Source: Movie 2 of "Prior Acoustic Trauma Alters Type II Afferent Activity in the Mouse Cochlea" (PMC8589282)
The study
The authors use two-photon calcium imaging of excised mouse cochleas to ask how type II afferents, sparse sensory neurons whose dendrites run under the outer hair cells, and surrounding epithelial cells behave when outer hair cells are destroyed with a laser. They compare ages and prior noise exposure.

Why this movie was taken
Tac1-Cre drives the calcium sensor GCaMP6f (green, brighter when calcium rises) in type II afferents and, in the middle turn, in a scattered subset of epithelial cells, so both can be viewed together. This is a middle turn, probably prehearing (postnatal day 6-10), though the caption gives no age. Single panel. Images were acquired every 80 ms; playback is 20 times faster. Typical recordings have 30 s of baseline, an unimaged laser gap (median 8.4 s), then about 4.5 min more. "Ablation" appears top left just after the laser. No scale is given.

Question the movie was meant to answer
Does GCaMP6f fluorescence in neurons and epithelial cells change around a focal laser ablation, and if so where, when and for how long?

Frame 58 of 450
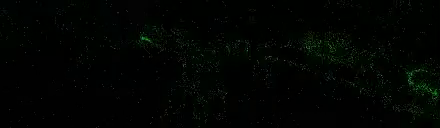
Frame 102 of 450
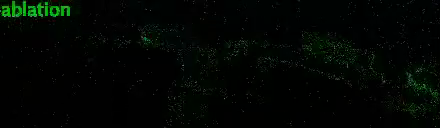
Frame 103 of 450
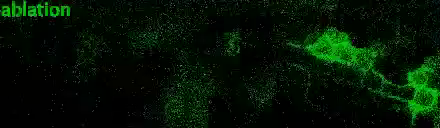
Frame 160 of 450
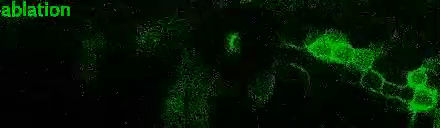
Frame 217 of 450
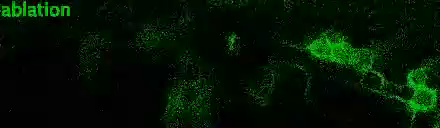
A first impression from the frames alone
The best baseline dendrite candidate may respond in only one segment. Seen: a slightly wavy line runs below the first cluster at baseline (clear at 58, 77 and 102). When the clusters flare at 103, its stretch below the first cluster does not visibly brighten. Only broken fragments remain to about 142, and they are hard to find later. Its far end appears to lie on the path of the lower strand between the ring and second cluster, which does brighten and stays bright. Inference: if this is one type II dendrite, calcium rose far from the wound but not nearer it. Possible causes are a severed or depolarized segment that lost sensor, local calcium entry, or a dendrite running out of the focal plane. The notes treat the baseline line and lower strand as separate, so this continuity is untested.

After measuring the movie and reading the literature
Faint nerve line fades beside bright cells
In one recording, a thin line that looks like a nerve branch brightens little or not at all beneath glowing cells after nearby cells are killed and then fades, but the bright strand thought to be its far end lies to one side and is not shown to be the same branch.

The decisive tests for a single dendrite, a z-stack and a calcium-independent marker, cannot be run here, and everything below concerns one line in one movie.

Before the laser, a thin wavy process runs beneath the first cell cluster. It is real: averaging the baseline shows it clearly, with a split-half pattern correlation of 0.93.

The reader said this stretch does not brighten. That is only partly right. In nine short bins, contrast over the surrounding haze rose in two, fell in two and was unresolved in five; allowing two pixels of displacement, five rose. None doubled on the fixed path. The rises on the fixed path are at x 348-359, near the ring; there is none at x 318-341. Pixels on the line gained about as much light as their neighbours, so haze explains most of the glow. What is firm is the fading: nine of nine bins fall below half their baseline contrast by frames 201-300. A re-encoding test argues against moderate compression as the cause, though a very harsh setting could do it.

The proposed continuity fails as drawn. The bright lower strand is separated from the traced line in all 45 columns compared, by 4-11 pixels, with the two periods in register to half a pixel, and it had no ridge at baseline. However, the line itself is very faint past x=360, so its true far course is uncertain. The traced far path brightens briefly, and the wound-side end brightens with a small displacement onto a new arc.

My reading is overlapping processes, haze, and local change near the wound, where baseline patterns are lost at once while the distal ring is preserved. The later fade may be sensor loss from injury or slow movement out of plane; this is inference. A weak response increasing away from the wound remains possible.

The source figure outlines this stretch as a responding neurite. My evidence does not overturn that. Off-line pixels in the outline rise as much as on-line pixels in 50 of 80 shifted placements, unlike the arc and strand, so neighbouring light probably contributes. But the outline stays above three standard deviations with 112 of 169 background choices. Contamination of this kind is well known, and mixed responding and silent segments are already in the paper.

What remains is a small caution about one outline.

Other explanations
1) One type II dendrite with calcium rising more away from the wound (about 12%). For: bins at x 348 and 354 rise about 1.6 fold while those at 330-341 fall; the traced far path rises 4-5 fold. Against: strand offset in 45 of 45 columns; the wound-side end also brightens, though perhaps as a different structure; baseline continuity is weak past x=360.
2) Middle stretch injured, losing sensor or calcium (10-15%; can coexist with the best reading). For: gradual fade in 9 of 9 bins, not explained by moderate compression. Against: drift out of plane looks the same; no marker.
3) Middle stretch responded modestly, as the authors score it (about 20%; overlaps rival 1). For: 2 of 9 bins rise on the fixed path, 5 of 9 with slack; the ROI passes z>3 with 112 of 169 background tiles. Against: no rise at x 318-341; on-line gain no larger than the surround.
4) Compression erased the line (about 5%). For: the harsh run cut contrast 8 to about 2. Against: half or more survives at moderate settings.

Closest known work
Nearest: PMC8589282 (source, opened): same field, this stretch outlined as responding (Fig 7A), mixed responding and silent segments (Figs 3-4), 'neural response area'. Left as new: only that line contrast does not double in any of 9 fixed-path bins and fades in 9 of 9, which the passages read do not mention.
PMC10899329 (opened, passages only): same group's review; type II responses and epithelial waves after laser damage; no segment-specific silence in those passages.
PMC8815790 (opened, passages only): false ROI transients from neighbours and background; same kind of problem, different tissue.
PMC5823956 (FISSA, abstract seen, not opened): out-of-focus contamination of ROIs.

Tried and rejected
Rejected as cause of the fade: whole-field drift, repeated frames, moderate codec loss. Codec attempt 1 gave no output; attempt 2 was harsher than the movie.
Withdrawn from my first report: the comparison of fold-changes (3.6 off the line, 2.0 on it). It is biased because off-line pixels start dimmer; absolute rises are nearly equal. Also narrowed: the hint that the published ROI depends on background choice, since most tiles (112 of 169) keep it above 3 SD.
Discarded: ridge values at x 362-380 and late fits at x 346-360, contaminated by strand and ring. Seconds were not assigned because playback timing is unclear. Three searches gave no direct precedent.

